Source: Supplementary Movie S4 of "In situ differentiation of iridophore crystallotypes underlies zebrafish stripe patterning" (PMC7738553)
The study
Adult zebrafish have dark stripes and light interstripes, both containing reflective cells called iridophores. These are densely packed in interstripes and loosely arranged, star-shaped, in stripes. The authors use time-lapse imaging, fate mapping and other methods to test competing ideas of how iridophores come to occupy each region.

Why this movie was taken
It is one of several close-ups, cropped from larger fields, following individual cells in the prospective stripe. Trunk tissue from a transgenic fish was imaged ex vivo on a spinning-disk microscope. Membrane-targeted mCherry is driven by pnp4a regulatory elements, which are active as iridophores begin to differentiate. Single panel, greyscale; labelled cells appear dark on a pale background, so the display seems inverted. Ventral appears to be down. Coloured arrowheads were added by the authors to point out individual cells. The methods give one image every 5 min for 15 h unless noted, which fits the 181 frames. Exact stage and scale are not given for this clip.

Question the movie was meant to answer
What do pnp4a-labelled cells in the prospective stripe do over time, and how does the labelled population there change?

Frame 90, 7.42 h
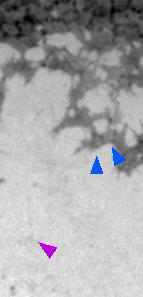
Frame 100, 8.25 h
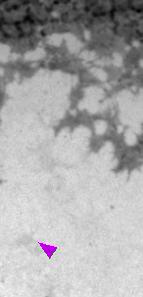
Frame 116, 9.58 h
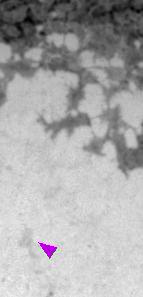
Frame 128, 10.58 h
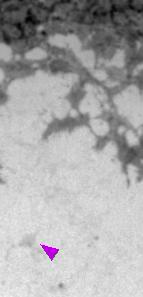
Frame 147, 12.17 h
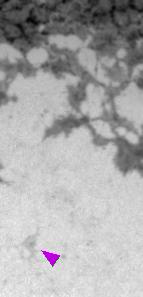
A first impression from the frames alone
An isolated cell becomes pnp4a-reporter positive, branches and stays in place. Seen: a patch barely above background at about 7.1 h grows clearer, becomes angular by about 10 h, sends a thin process dorsally near 12 h and is still isolated and angular at 15 h. No labelled cell travels to it from the front. Established: pnp4a regulatory elements become active as iridophores begin to differentiate. Inference: a progenitor already lying in the stripe region is starting differentiation there. Its outline enlarges while its label strengthens, which argues against simple compaction. Drift into focus or arrival while unlabelled is not excluded.

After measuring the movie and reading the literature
New reporter-positive cell appears far from the interstripe
One faint isolated cell becomes visible with an iridophore reporter and branches near where it first appears, but the authors had already marked, pictured and described this same cell as newly expressing pnp4a.

What cannot be tested here comes first: the movie has no z-stack, no lineage label and no marker of final fate. Everything below concerns 1 cell in 1 movie.

Zebrafish iridophores are thought either to spread out from the first light interstripe or to differentiate where they are needed. The first reader read a dim patch, far ventral to the labelled front, as a progenitor starting differentiation on the spot.

The patch is real. Its contrast exceeded all 30 control spots from about 8 h, and 0 of 114 distant sites rose comparably. It may be detectable from 6 h, before the authors' arrowhead at 7.1 h, but this depends on a baseline I chose after an earlier one gave 9.2 h. Its outline grew until about 10 h and then stopped; integrated contrast rose about eightfold overall, mostly before 10 h. Compaction fails, but 'enlarging while strengthening' describes only the early part. The cell extended and withdrew processes and moved about 7 pixels, or 13 relative to a nearby punctum, well under a cell diameter. No labelled cell reached it.

A real rise in reporter in a nearby cell is the best account, about 70%. Against it, a punctum sharpened around onset, an unmarked patch gained contrast slightly earlier, and front sharpness later rose alongside the cell. In its favour, dividing by the punctum still leaves a sixfold rise, and the front was least sharp when the cell emerged. Drift into focus stays at about 20%. Unlabelled arrival is invisible to this reporter. The authors note that xanthophores weakly express pnp4a, so iridophore fate is inference, about 55%.

By eye, author-marked appearances recur in 2 of 4 opened movies, S2 and S3; S5 shows an unmarked cell strengthening; S1 has none. My box measurements for S2 and S3 did not work and lend no support.

None of this is new. The movie legend says the purple arrowhead marks a cell newly acquiring the reporter, Supplementary Fig. 1d shows this cell, and the text uses such cells as evidence for differentiation in situ. The figure also corrects the location: likely prospective secondary ventral interstripe, not stripe. The cell thus says little about how loose stripe iridophores arise. Photoconversion and daily imaging in the same paper carry that argument. An earlier paper describes spreading from the first light stripe instead.

Verdict: observation confirmed, interpretation partly supported, already the authors' own result.

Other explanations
(1) An already labelled cell rises into the imaged depth, about 20%. For: the focus-related changes above, and real focus excursions in S5. Against: the punctum plateaus at 18-20 while the cell goes on rising; the front was least sharp at about 7-8.5 h, just as the cell emerged; the unmarked patch does not follow it (rho -0.27). A puncta of unknown depth cannot exclude movement of this one cell. (2) Xanthophore with low pnp4a, about 20% as identity, compatible with real reporter rise. For: authors state xanthophores weakly express pnp4a and move little. Against: compact, with processes that come and go, and still increasing at 14 h. No marker. (3) Unlabelled progenitor arriving shortly before expression, about 25%, overlapping with the main account; progenitors are described as migrating from peripheral nerves to the hypodermis before differentiating. (4) Compaction alone or display scaling, under 3%: area and integrated contrast rise together, and distant sites stay flat.

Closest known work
Nearest: PMC7738553 (source, opened): same cell, same event, same inference; nothing biological is left as new. PMC9325738 (opened): name correction only. PMC6161917 (passages opened): pnp4a reporter, 15 h imaging at 5 min, measures proliferation; states progenitors migrate from peripheral nerves to the hypodermis and differentiate; not this onset. PMC6588384 (passages opened): pnp4a rises late in iridophore pseudotime; no live onset. PMC3667786 (passages opened): pnp4a element drives iridophore-specific expression; no live onset in the passages read. PMC4853480 (passages opened): opposite view, a loose net spreads from the first light stripe and re-aggregates. PMC4446668 and PMC3098193: openings only in search results, not opened.

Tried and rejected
Labelled arrival from the front: not seen. Compaction: rejected. Global brightening, bleaching, rescaling: distant sites flat, field fading. Focus: tested with front sharpness, a local punctum, an unmarked patch and a punctum-normalised signal; weakened, not removed. Onset threshold from frames 1-60 gave frame 111; the quiet-window choice giving frame 73 was post hoc. Box measurements in S2 and S3 were contaminated by the moving dense interstripe and fell rather than rose in S3 (96 to 64) and in the early part of S2; they are not used, and repeats there rest on viewing and author arrowheads. The S5 box also contained dark puncta early, and a blank S5 control box fluctuated between 10 and 31, so its 31 to 57 rise is only suggestive.

